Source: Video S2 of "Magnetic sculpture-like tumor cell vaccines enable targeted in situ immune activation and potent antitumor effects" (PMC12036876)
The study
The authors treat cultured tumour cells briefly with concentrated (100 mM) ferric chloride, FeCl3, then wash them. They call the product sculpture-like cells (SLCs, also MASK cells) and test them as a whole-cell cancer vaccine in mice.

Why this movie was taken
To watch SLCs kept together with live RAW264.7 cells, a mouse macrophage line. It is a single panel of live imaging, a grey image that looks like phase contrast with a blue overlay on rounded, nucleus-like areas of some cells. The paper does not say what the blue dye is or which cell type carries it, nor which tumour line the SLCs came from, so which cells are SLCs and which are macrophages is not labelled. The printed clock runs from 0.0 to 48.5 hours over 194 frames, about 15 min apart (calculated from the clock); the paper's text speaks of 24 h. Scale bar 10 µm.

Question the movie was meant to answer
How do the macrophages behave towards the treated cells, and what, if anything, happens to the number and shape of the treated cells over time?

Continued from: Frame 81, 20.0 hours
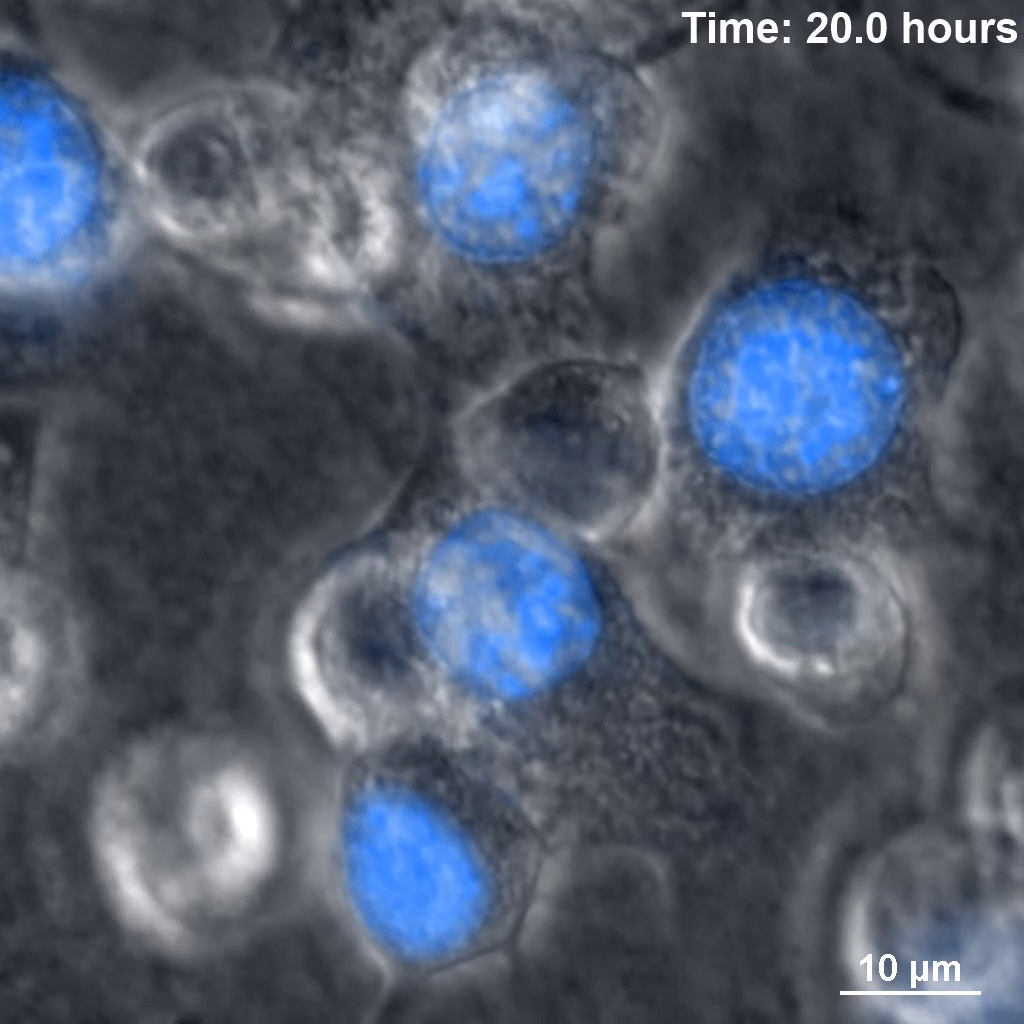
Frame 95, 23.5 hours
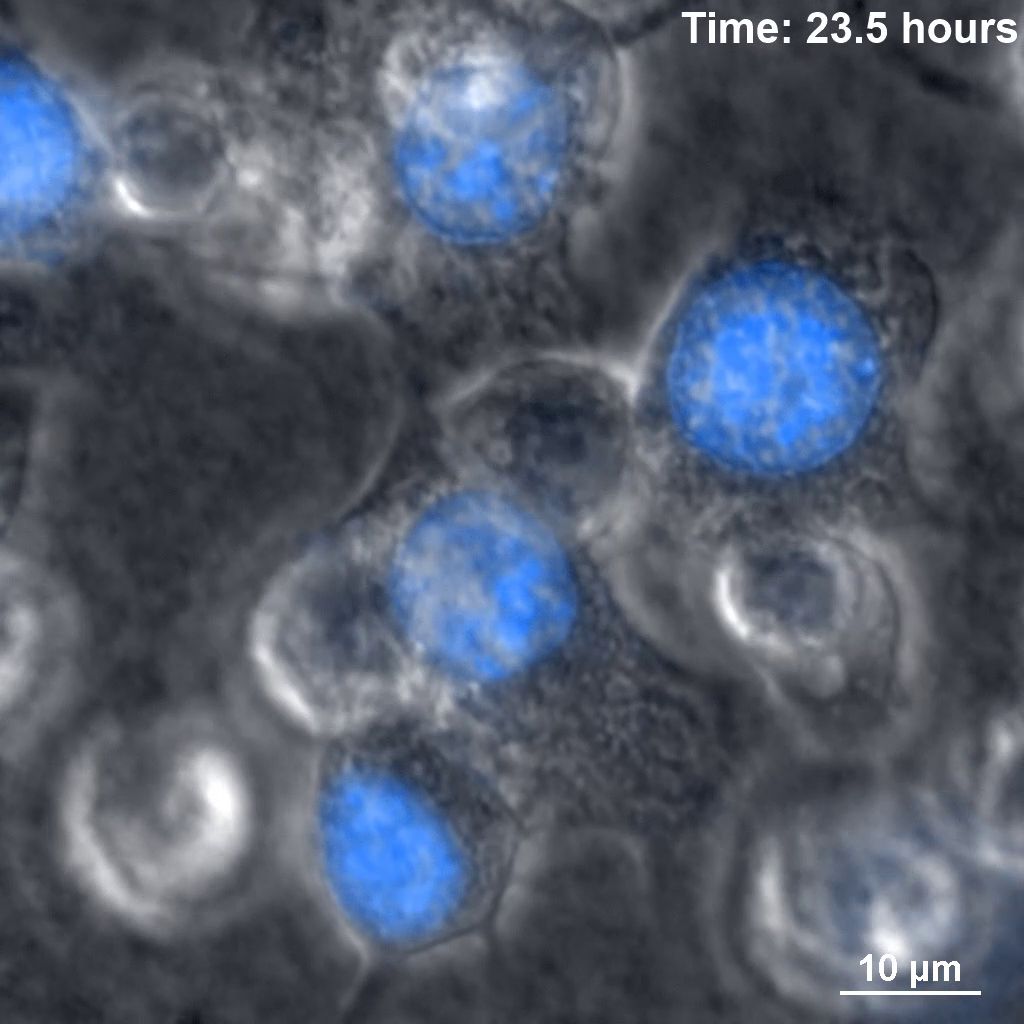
The macrophages, as I read the unmarked cells, repeatedly extend and withdraw without securing a target. The crescent-shaped cell pushes its free edge about 2.5 µm away from the central nucleus by 21.7 hours, draws back by 22.2, extends again by 23.0 and partly retracts by 23.5. These cycles probably reflect alternating actin-driven protrusion and myosin contraction while the cell stays attached. The rounded cell below the right-hand marked cell turns a thin rim, already present at 20.0 hours, into a lobed skirt: it bulges around a vesicle-like body by 21.5-21.7 hours and reaches well away from its neighbour by 22.5-23.5.

The faintly marked cell moves about 5 µm back toward the group by 20.5 hours, then mostly holds position. Its signal becomes diffuse beneath re-formed folds, so the earlier concentration does not argue for a compact ingested body. The dark centres of the crescent and gap cells, like that of the cell below the right-hand marked cell, carry a slight marker tint above background. Nucleus-sized tint in several unmarked cells makes weak macrophage nuclear staining likelier than haze.

All five marked nuclei keep their outlines and mutual spacing, so nearly a day of contact has caused no evident dismantling.

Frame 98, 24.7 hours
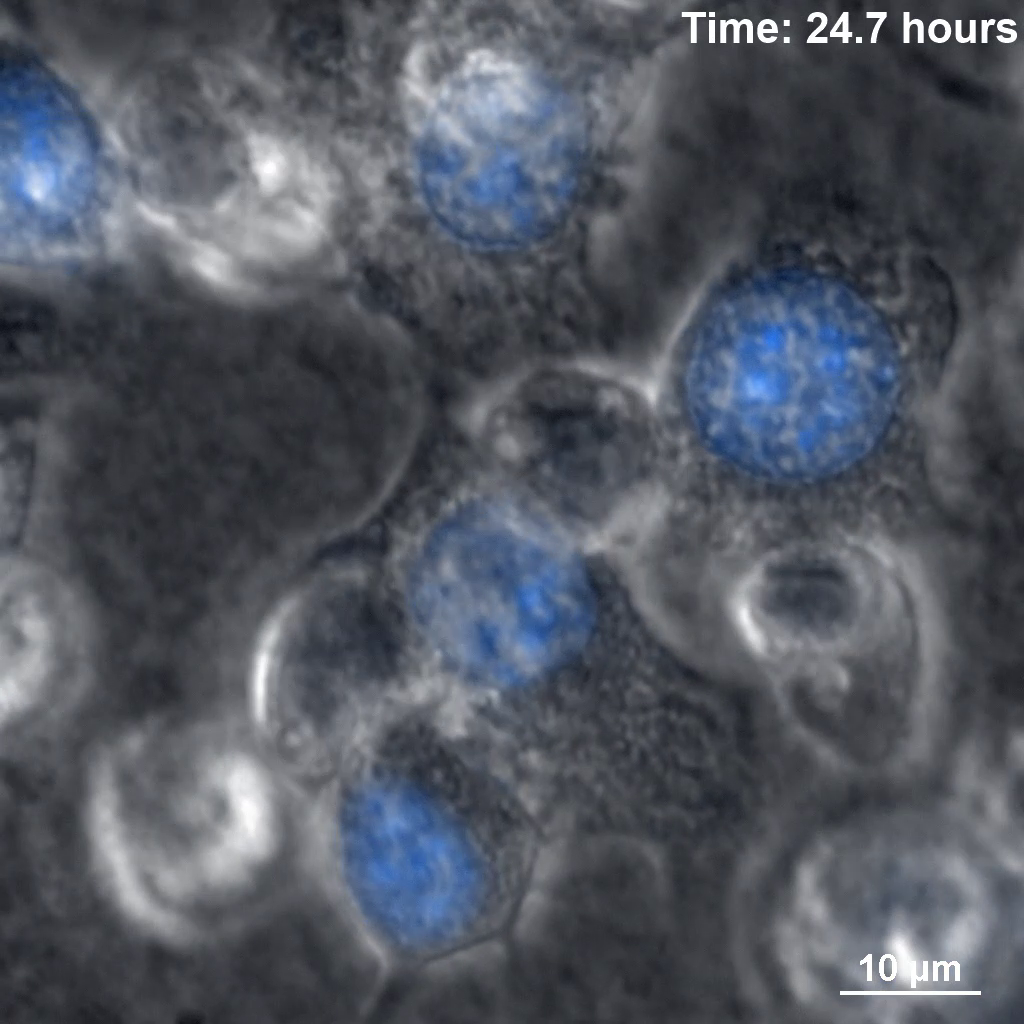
The crescent-shaped cell, still probably a macrophage, now spreads onto a second target. It changes little until 23.8 hours. By 24.7 hours it has flattened and pushed a lobe about 3 µm along the lowest marked cell's upper flank, into the gap beside the bright rounded cell, and its free edge lies about 1.5-2 µm farther from the central nucleus. Granular or vesicle-like bodies sit at the lobe's tip. Actin-driven spreading probably underlies this, but one new contact is not engulfment.

The cell below the right-hand marked cell keeps its skirt, now longer and more tapered. The compact body between the two uppermost marked cells loses its round outline among re-formed folds.

The marker dims in all five nuclei at once, across a gap in recording, so a change in illumination or exposure is likelier than synchronous DNA loss. Their outlines and spacing hold through a shared 1.5 µm drift, so a full day brings no visible dismantling.

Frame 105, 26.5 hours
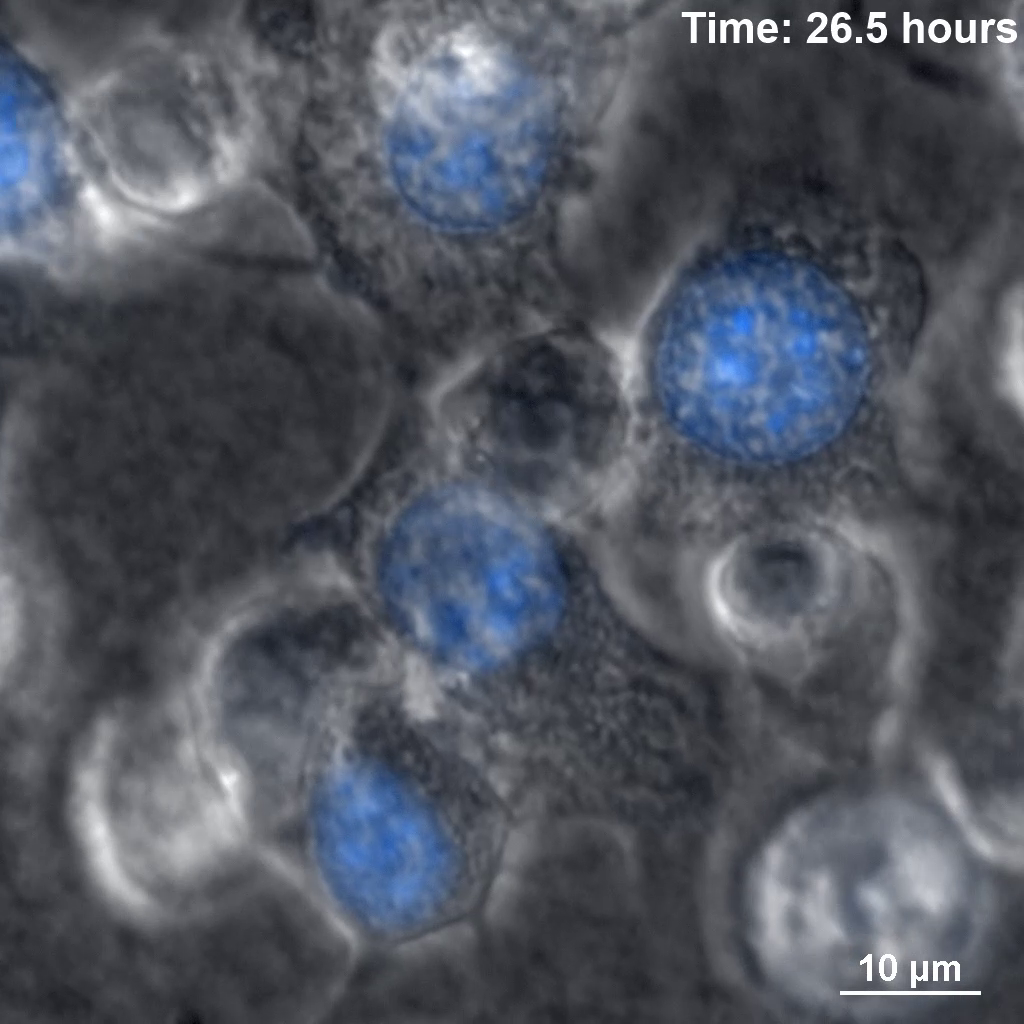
The crescent-shaped cell, still probably a macrophage, builds on its second contact. By 26.0-26.5 hours its lobe reaches farther down between the lowest marked cell and the bright rounded cell, pressing against or overlapping the latter, and its outer edge bulges 1-2 µm farther from the central nucleus. Actin-driven spreading along an available surface would explain this; no cup closes around either target.

The cell between the two uppermost marked cells withdraws: it contracts its bright folds into a rounded body by 25.5-26.0 hours and shifts about 3-4 µm toward the leftmost marked nucleus, leaving a smooth triangular area that could be a thin lamella or a neighbour's margin. The cell below the right-hand marked cell keeps its skirt as a thin sheet; its inner lobe and lower tip change from frame to frame and its contrast weakens, but its side edges stay in place, so this protrusion is lasting rather than transient. The gap cell still alternates between angular and rounded.

All five marked nuclei keep their shapes and spacing through a shared 2.5 µm drift, so renewed contact still brings no visible erosion.

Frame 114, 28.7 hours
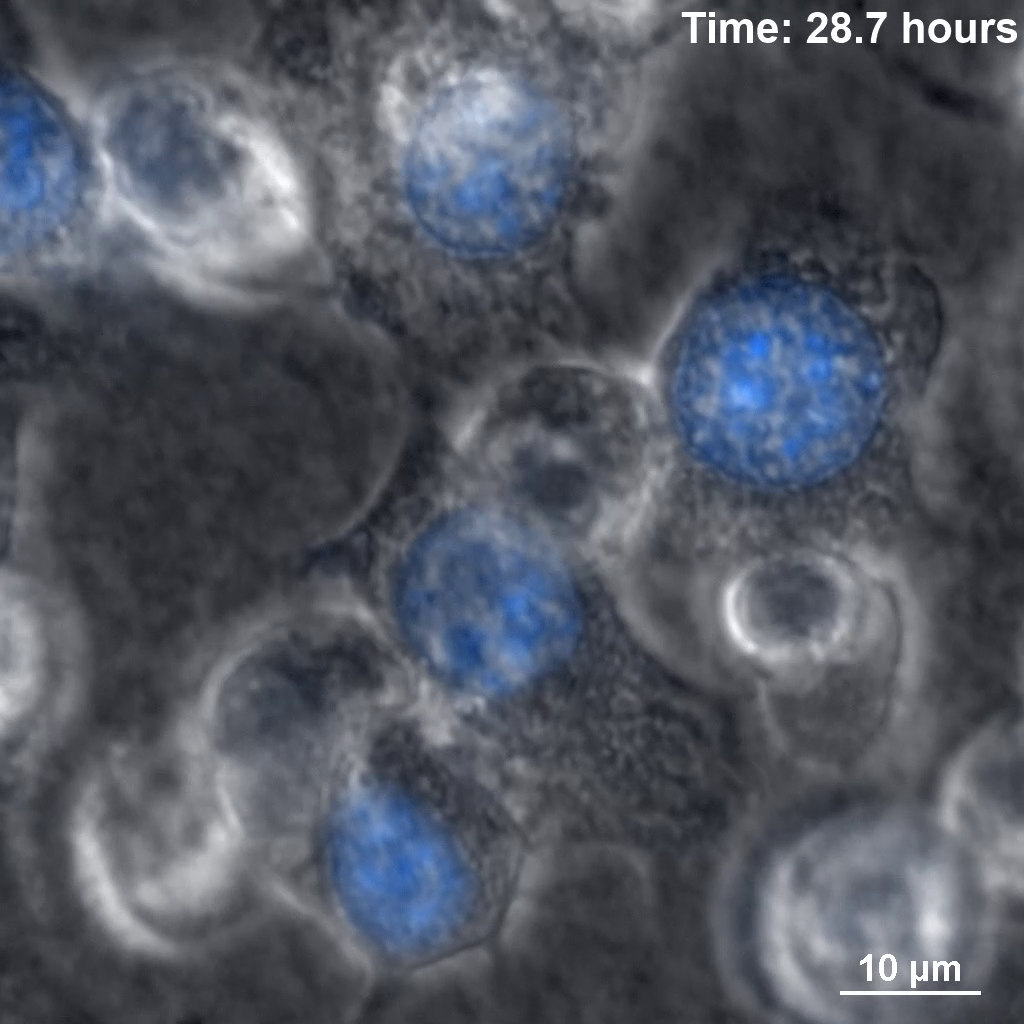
The cell between the two uppermost marked cells, probably a macrophage, switches the side on which it protrudes. Until 27.7 hours its bright material lies toward the leftmost marked cell. By 28.0 hours bright folds rise on the opposite flank, inside the smooth triangular area, and advance about 3 µm across it by 28.7 hours, toward the neighbouring marked cell. Actin polymerisation has probably shifted to a new front. The folds stay within the triangle's outline, which favours its being this cell's own thin lamella, though a neighbour's margin is possible. Its dark centre, about 8-9 µm across and faintly marker-tinted, resembles a weakly stained macrophage nucleus, although haze could contribute.

The cell below the right-hand marked cell keeps its thin skirt, now somewhat shorter and rounder at the tip. The crescent-shaped cell holds both contacts without enclosing either target.

All five marked nuclei keep their outlines and spacing through a shared drift of about 2 µm, so this renewed probing brings no visible erosion.

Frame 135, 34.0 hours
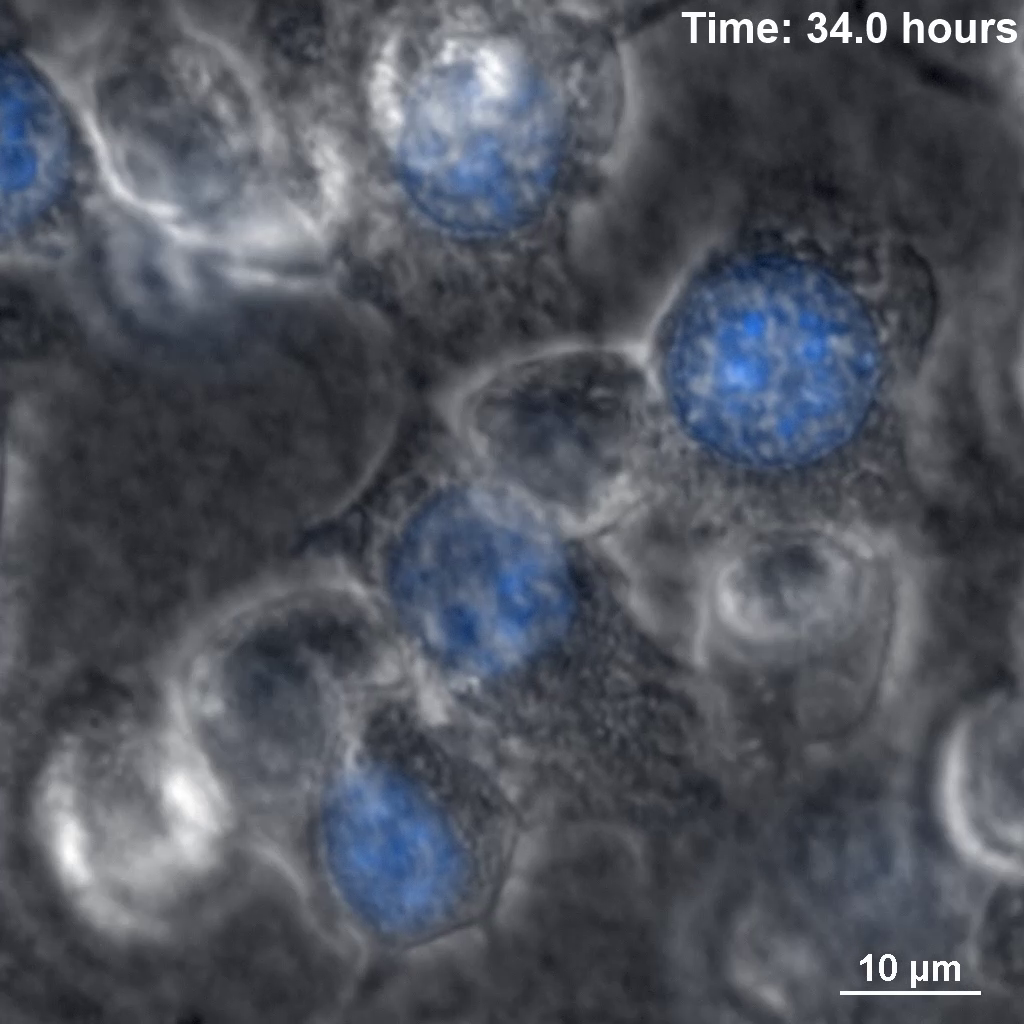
The unmarked cells, probably macrophages, keep remodelling against targets that stay inert. The bright rounded cell pulls its folds into a tight horseshoe, thickest on the side facing the crescent-shaped cell by 32.2-33.0 hours, and ends about 1.5 µm farther from the lowest marked cell. Contraction probably drives this withdrawal. The cell below the right-hand marked cell gradually loses its bright ring while its skirt persists, consistent with adhesion and flattening.

The folded bright material that has lain over and beside the uppermost central nucleus since the start thickens slightly at one end by 33.0-34.0 hours. It may be part of a macrophage on top of the marked cell, but nothing encloses the nucleus. The faintly marked cell near the lower right edge loses its bright, crisp folds within about half an hour, by 31.0 hours, leaving a dark, tinted, nucleus-like centre in a broad grey area. The bright edge of the cell beside it stays sharp, so sudden flattening is likelier than a field-wide focus shift, though deterioration is possible.

All five marked nuclei keep their outlines and spacing through a shared 1.5 µm drift, so dismantling is still not evident at 34 hours.

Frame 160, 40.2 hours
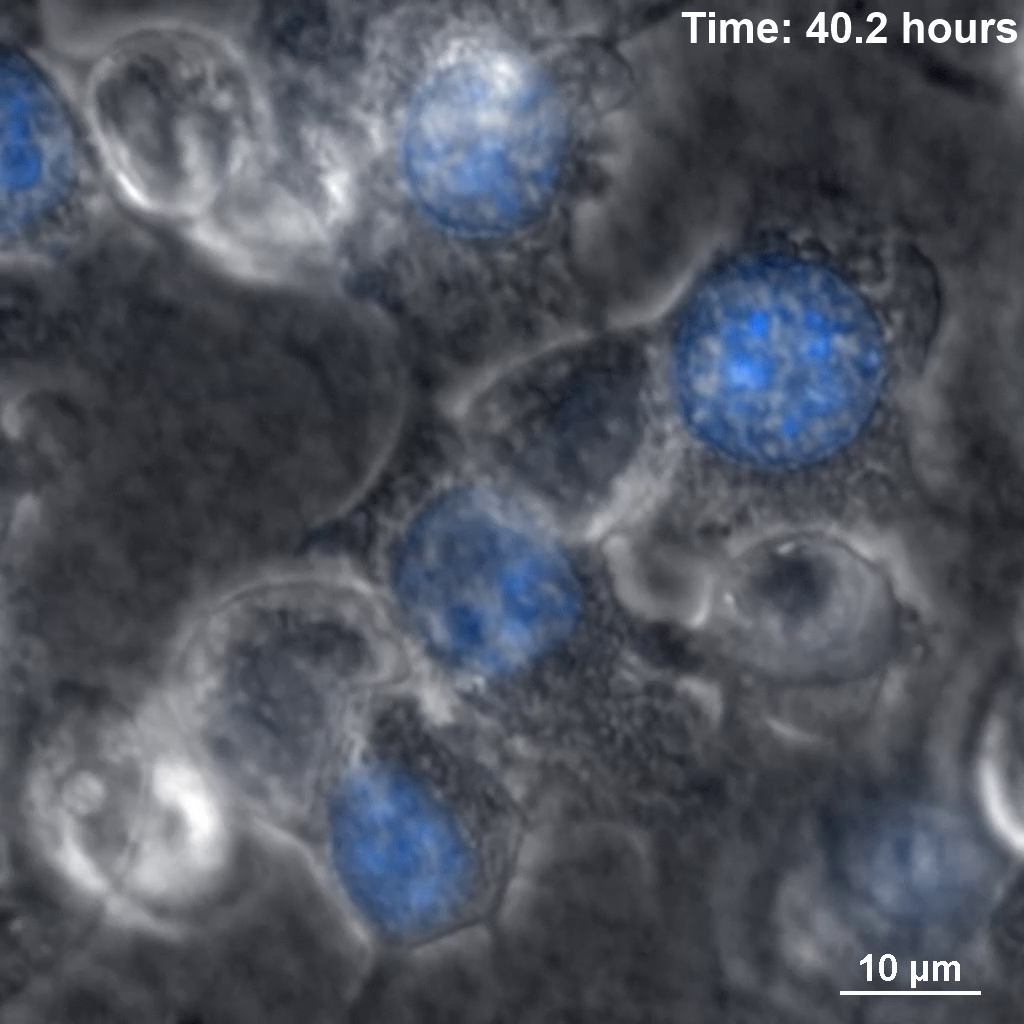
The cell below the right-hand marked cell, still probably a macrophage, changes most decisively. Its skirt persists through 38.2 hours, but by 39.2 the cell body has spread out into it, forming a broad oval about 12-13 µm across with a nucleus-like dark centre and only a narrow strip of sheet beyond it. Beside it, the clear space bordered since the start by this cell and the central and right-hand marked cells shortens from a long taper into a rounded, lobe-like opening. The macrophage's thin edge has probably reached the central cell's flank and closed its lower end; a bleb of either cell is less likely, because the smooth area was already there. The gap cell, rounded at 37.0, spreads into an angular sheet against its two marked neighbours. Actomyosin remodelling could drive these changes.

Beside the cell between the two uppermost marked cells, a blurred, faintly tinted body disappears between 37.0 and 38.2 hours, probably a loosely attached cell leaving.

Near the lower right edge, the faint marker gathers into a nucleus-sized patch about 10 µm across, which favours a nucleus, though ingested material remains possible.

All five marked nuclei keep their form and spacing. The material over the uppermost central one thickens around 36-37 hours and thins by 40.2, without enclosing it.

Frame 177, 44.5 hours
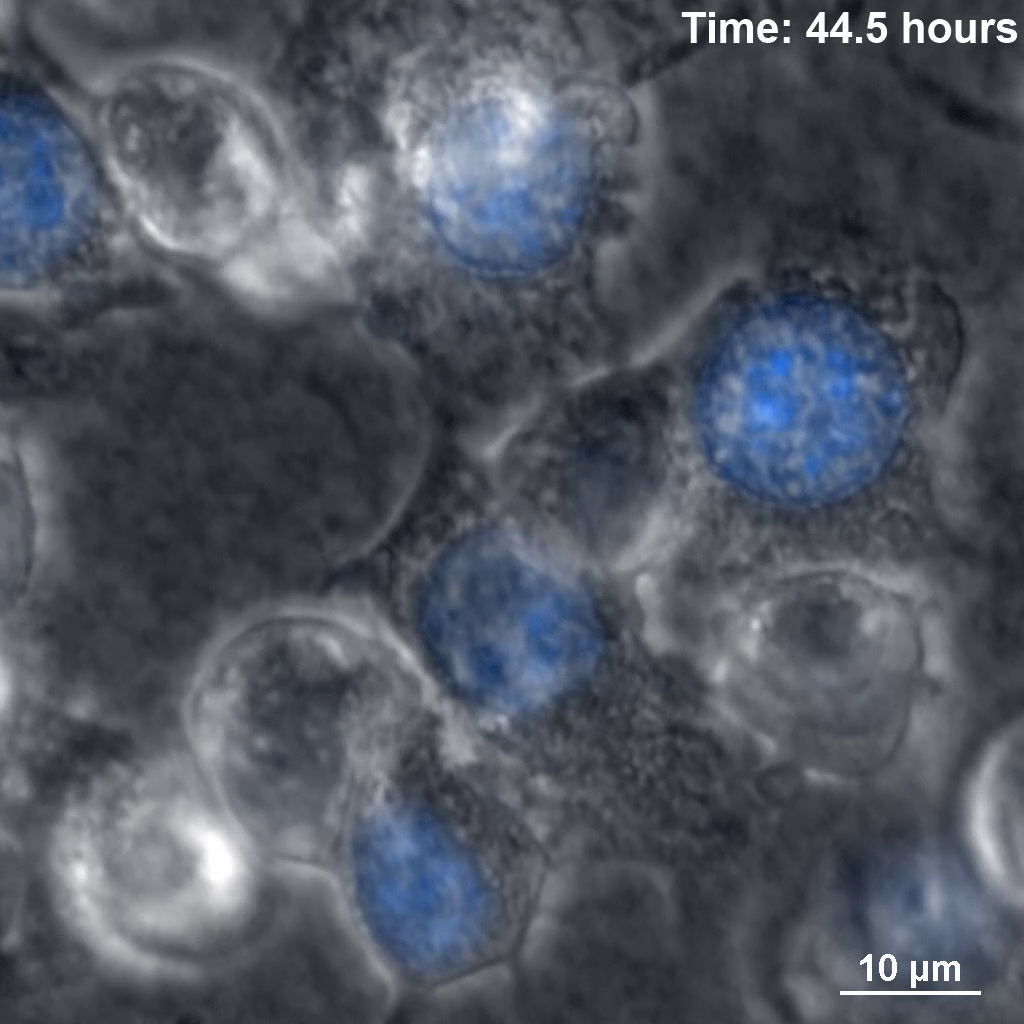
The gap cell, still probably a macrophage, spreads and then partly recoils. By 42.5-43.7 hours it stretches its straight edge along the upper flank of the right-hand marked cell, and by 44.5 that edge is kinked and the sheet shorter. Its faintly tinted, oval centre looks like a weakly stained nucleus. Actin-driven spreading followed by contraction would explain this.

The rounded clear opening between the central marked cell and the cell below the right-hand one persists through 43.0 hours, is encroached on from 43.7 and is a narrow remnant by 44.5. The unmarked cell is probably spreading its thin edge into this space; no bleb or sheet of the marked cell needs to retract. That cell broadens to about 15 µm with concentric folds, while the bright rounded cell closes its horseshoe into a ring.

Folded material thickens again over the uppermost central nucleus by 43.0-44.5 hours, so that coverage fluctuates, perhaps repeated macrophage probing, without enclosure. All five marked nuclei keep their form and spacing through a shared 3.2 µm drift, so still no dismantling is evident.

